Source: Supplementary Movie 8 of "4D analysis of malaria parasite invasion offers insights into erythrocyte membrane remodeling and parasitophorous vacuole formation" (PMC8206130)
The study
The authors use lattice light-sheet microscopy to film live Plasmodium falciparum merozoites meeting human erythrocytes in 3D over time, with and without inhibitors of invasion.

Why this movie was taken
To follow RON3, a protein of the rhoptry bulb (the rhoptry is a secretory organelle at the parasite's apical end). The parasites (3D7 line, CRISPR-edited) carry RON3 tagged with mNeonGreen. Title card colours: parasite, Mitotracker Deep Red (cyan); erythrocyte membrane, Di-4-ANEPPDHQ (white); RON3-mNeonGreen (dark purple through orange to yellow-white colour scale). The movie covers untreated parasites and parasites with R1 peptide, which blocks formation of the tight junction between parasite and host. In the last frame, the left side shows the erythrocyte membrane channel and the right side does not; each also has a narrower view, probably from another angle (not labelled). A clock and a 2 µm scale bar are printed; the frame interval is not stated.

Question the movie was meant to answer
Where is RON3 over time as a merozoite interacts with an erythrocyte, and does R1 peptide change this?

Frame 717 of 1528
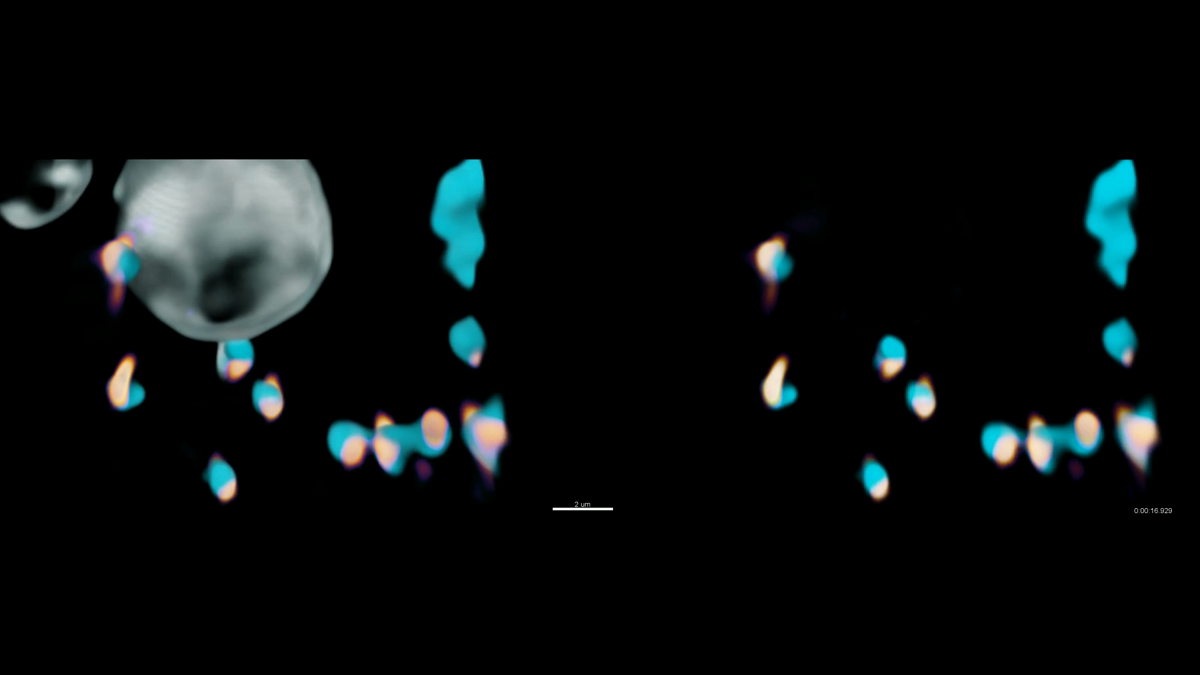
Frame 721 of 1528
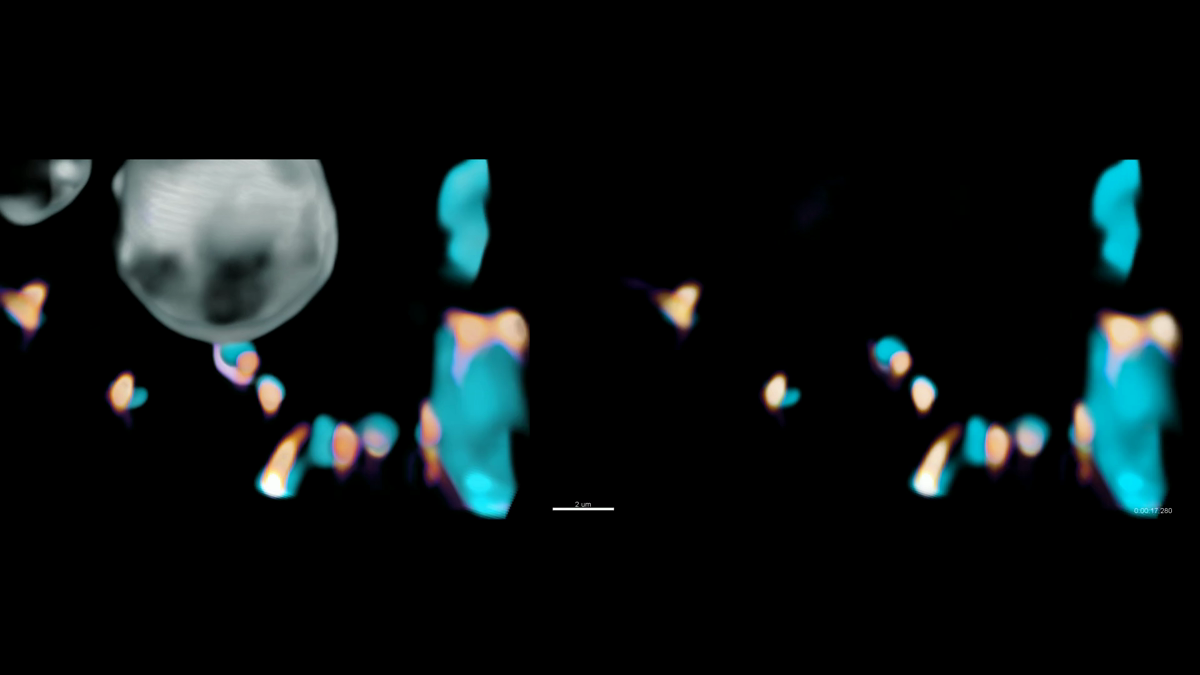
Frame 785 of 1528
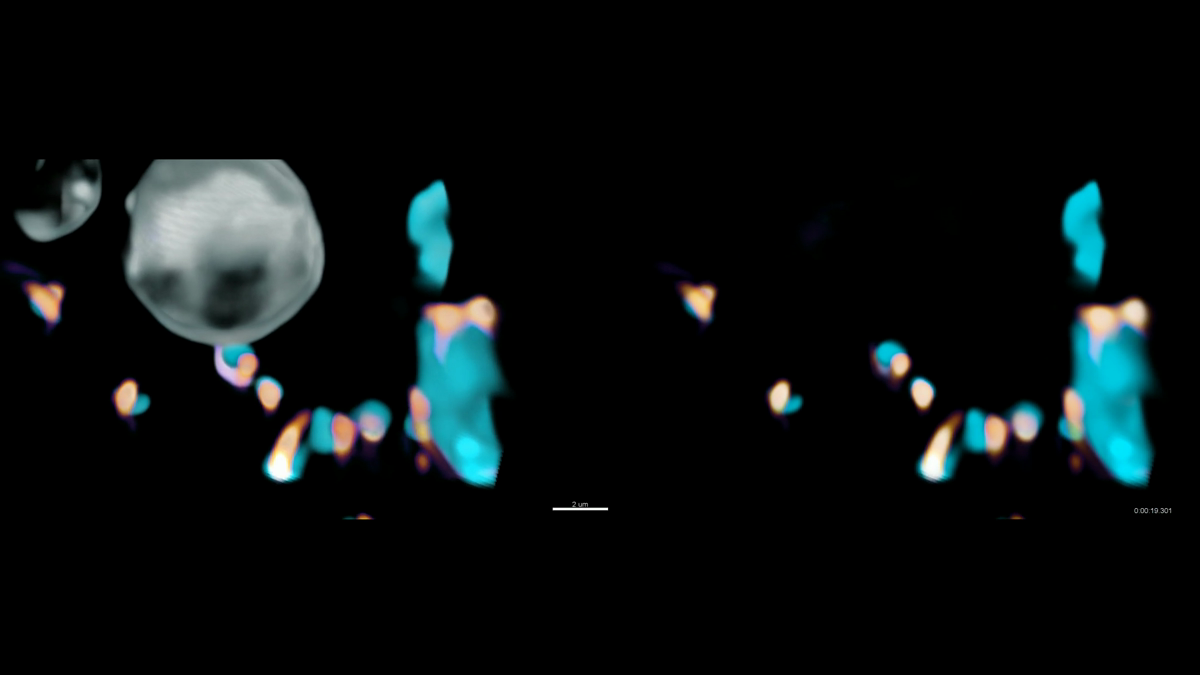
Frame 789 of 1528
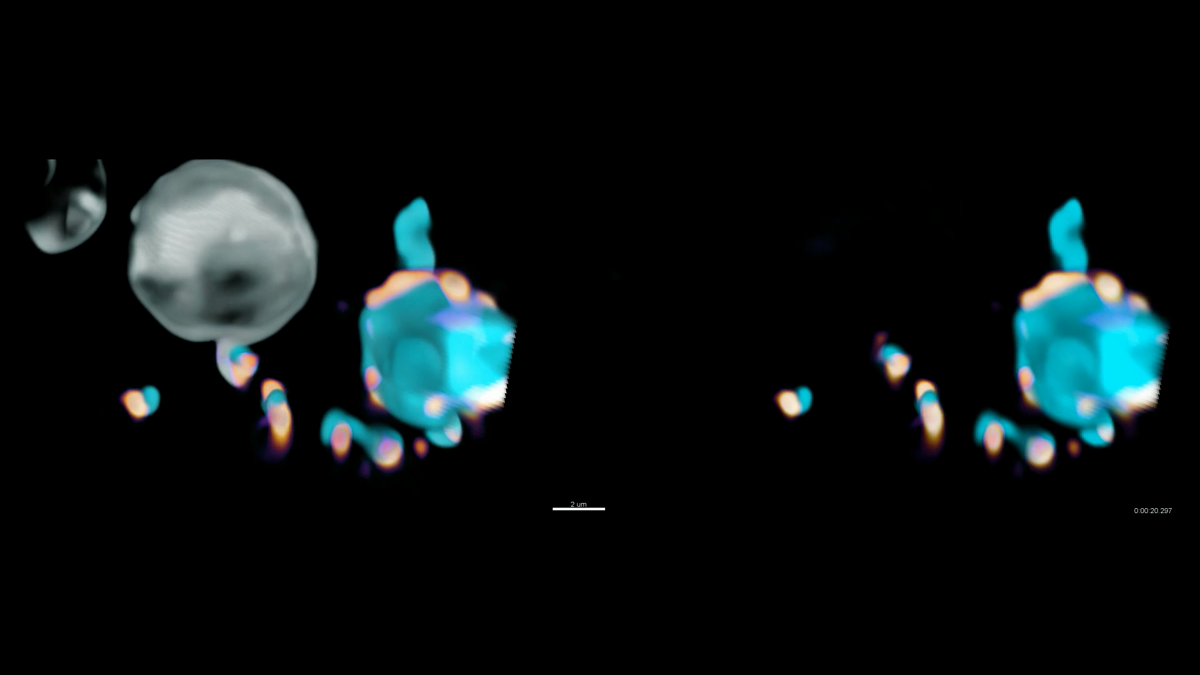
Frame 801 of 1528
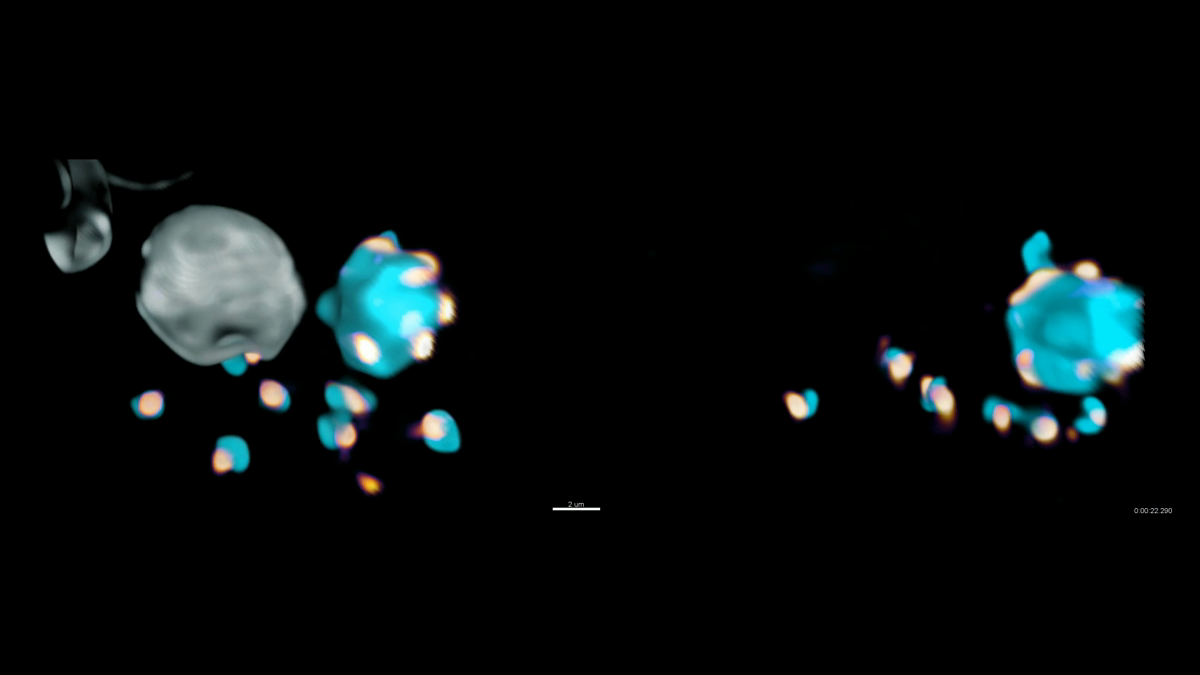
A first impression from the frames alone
Possible two-step emptying of the bulb: the store looks smaller when a RON3-tinted host strand appears, and is lost about a minute later. Seen: the attached merozoite's RON3 body is comparable to free stores early on. It looks smaller in the ~17 s volume, when the Di-4-ANEPPDHQ strand beside it first carries a RON3 tint. In most later volumes it stays small beside full-sized free stores, and by about 1:48 almost none is left. Inference: a first partial release into pulled-out host membrane may precede final discharge. If so, the small body at 1:27 favours the long-attached cell over the fully loaded newcomer as the one that discharged. Counter-evidence: the RON3 body at the site looks larger again around frame 871, which could be a turn or an overlapping merozoite.

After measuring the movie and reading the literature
One blocked malaria parasite releases RON3 over minutes
In the single filmed case, a malaria parasite prevented from gripping a red cell first put some of its stored protein RON3 onto a thread of red-cell membrane, still visibly held a smaller store about a minute later, and only then did the protein show over the red cell.

Two limits come first. Integrated RON3 could not be measured, because only saturated, blended renders exist; and the test for a clean store drop at 17 s came out against the finding. Everything below is one event in one movie.

A merozoite that cannot form a tight junction still empties its rhoptry bulb onto the host. The question is whether it does so in one go.

The attached merozoite starts with a full store: 0.52-0.58 µm² of projected RON3 in the first 10 s, against about 0.54 for free merozoites. A strand of host membrane lies along its flank at about 12-15 s without RON3. In the 17 s volume RON3 appears along it and stays to about 20 s, with mean red 81-98 while the erythrocyte body reads below 1. Bleed-through would tint the cell and the earlier grey strand, so the first reader's tint is real.

The store is less tidy. It looks small from about 12 s, before RON3 reaches the strand, and large again at 20 s when store and strand merge. Pose and blending alter this measure two-fold. After the membrane recoils it is mostly smaller: medians 0.35 µm² at 20-30 s, 0.25 at 30-40 s and 0.22 at 40-80 s, with the free median near 0.6. Scatter is wide, 0.07-0.34 at 40-80 s, and one free store was often as small at 20-30 s. The enlargement at frame 871 is a second merozoite in front. General fading is unlikely, since free stores do not shrink.

The erythrocyte surface gives a second clock. Its RON3-positive fraction is at most 0.010 from about 21 to 80 s, apart from one overlap frame, then 0.01-0.04, reaching about 0.14-0.15 after two minutes. It was 0.012-0.013 before the quiet period, and the mask omits about 0.4 µm around the store, so local release would be missed. The long-attached cell is the likelier late source: 0.25-0.26 before and 0.26 after the encounter, against 0.69-0.87 for the newcomer. The bodies merge in between, so identity is inferred.

Early tether transfer and later spread are seen. Two discrete discharges, and any cause, are untested; a slow leak fits at least as well.

The source paper already reports RON3 moving down a tether and onto the host membrane until echinocytosis. Fig. 4g displays strand, store-retaining intermediate and final membrane signal; Supplementary Fig. 5c shows the fixed equivalent. Left as new are a rough size of the retained store and the quiet minute. The other papers opened describe ordered release of different rhoptry proteins and single-rhoptry merozoites that still discharge, not staged release of one protein.

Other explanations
1. Single slow release (the authors' 'continued to be distributed'). For: gradual decline 30-100 s; release near the store would be masked out in a check. Against: about 60 s with little RON3 over the rest of the erythrocyte. About 0.45.
2. Shrinkage is only pose, depth or occlusion in a saturated render. For: swing 0.27 to 0.67 µm² within about 10 s, five-fold scatter at 40-80 s, bright store in Fig. 4g panel 4. Against: small through 20-40 s under changing camera angles while the free median is not. About 0.25 for the whole drop; it probably explains the 12-17 s part.
3. Strand tint is dye bleed-through. For: bright dye edges show faint tint in the untreated slice. Against: the grey strand at 691-718 has no RON3 and the erythrocyte body reads 0.1-0.9 at 721-799. About 0.05.
4. The loaded newcomer discharged. For: bodies overlap and the store is hidden at 973-991. Against: store 0.25-0.26 before and 0.26 after, newcomer 0.69-0.87. About 0.12; identity is inferred.
5. Two rhoptries emptied one after the other: not resolvable here. About 0.1.
These are not mutually exclusive.

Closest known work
NEAREST: PMC8206130 (opened; source): the same event, with RON3 moving down a tether and onto the host membrane under R1. Left as new: only a rough size of the retained store and the roughly one-minute interval, from one event.
PMC3458004 (opened at passages): ordered release of different rhoptry proteins (RON2, RAP1, PFF0645c) from fixed samples; not stages of one protein in one live cell.
PMC11441699 (opened at passages): says rhoptries fuse during invasion and that single-rhoptry RON11-deficient merozoites still discharge and cause echinocytosis; no live bulb-protein time course in those passages.
PMC10340547 (not opened, search abstract): RON3 discharged into the PVM during invasion.
PMC2816683 (not opened, search abstract): sequential triggers for apical organelles, not stages of one bulb.

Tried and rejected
Ratios without scale correction were confounded by zoom, so I used each frame's scale bar. The first clock crop missed the clock. Scaling to erythrocyte diameter was rejected because the schizont occludes the cell and the view tilts. Frame 883 was excluded because segmentation jumped to a foreground merozoite; 973-991 because of overlap or a hidden store. Late threshold-200 points on other objects are not used. Frame-871 regrowth was rejected as an overlap. Integrated intensity was not attempted because of saturation. The erythrocyte p99 at frames 706 and 718 (172-174) comes with a low mean (3.3-3.4), which I take to be merozoite RON3 overlapping the outline, so those frames are not used as the bleed-through reference. Searches for staged or two-rhoptry discharge found no live equivalent.

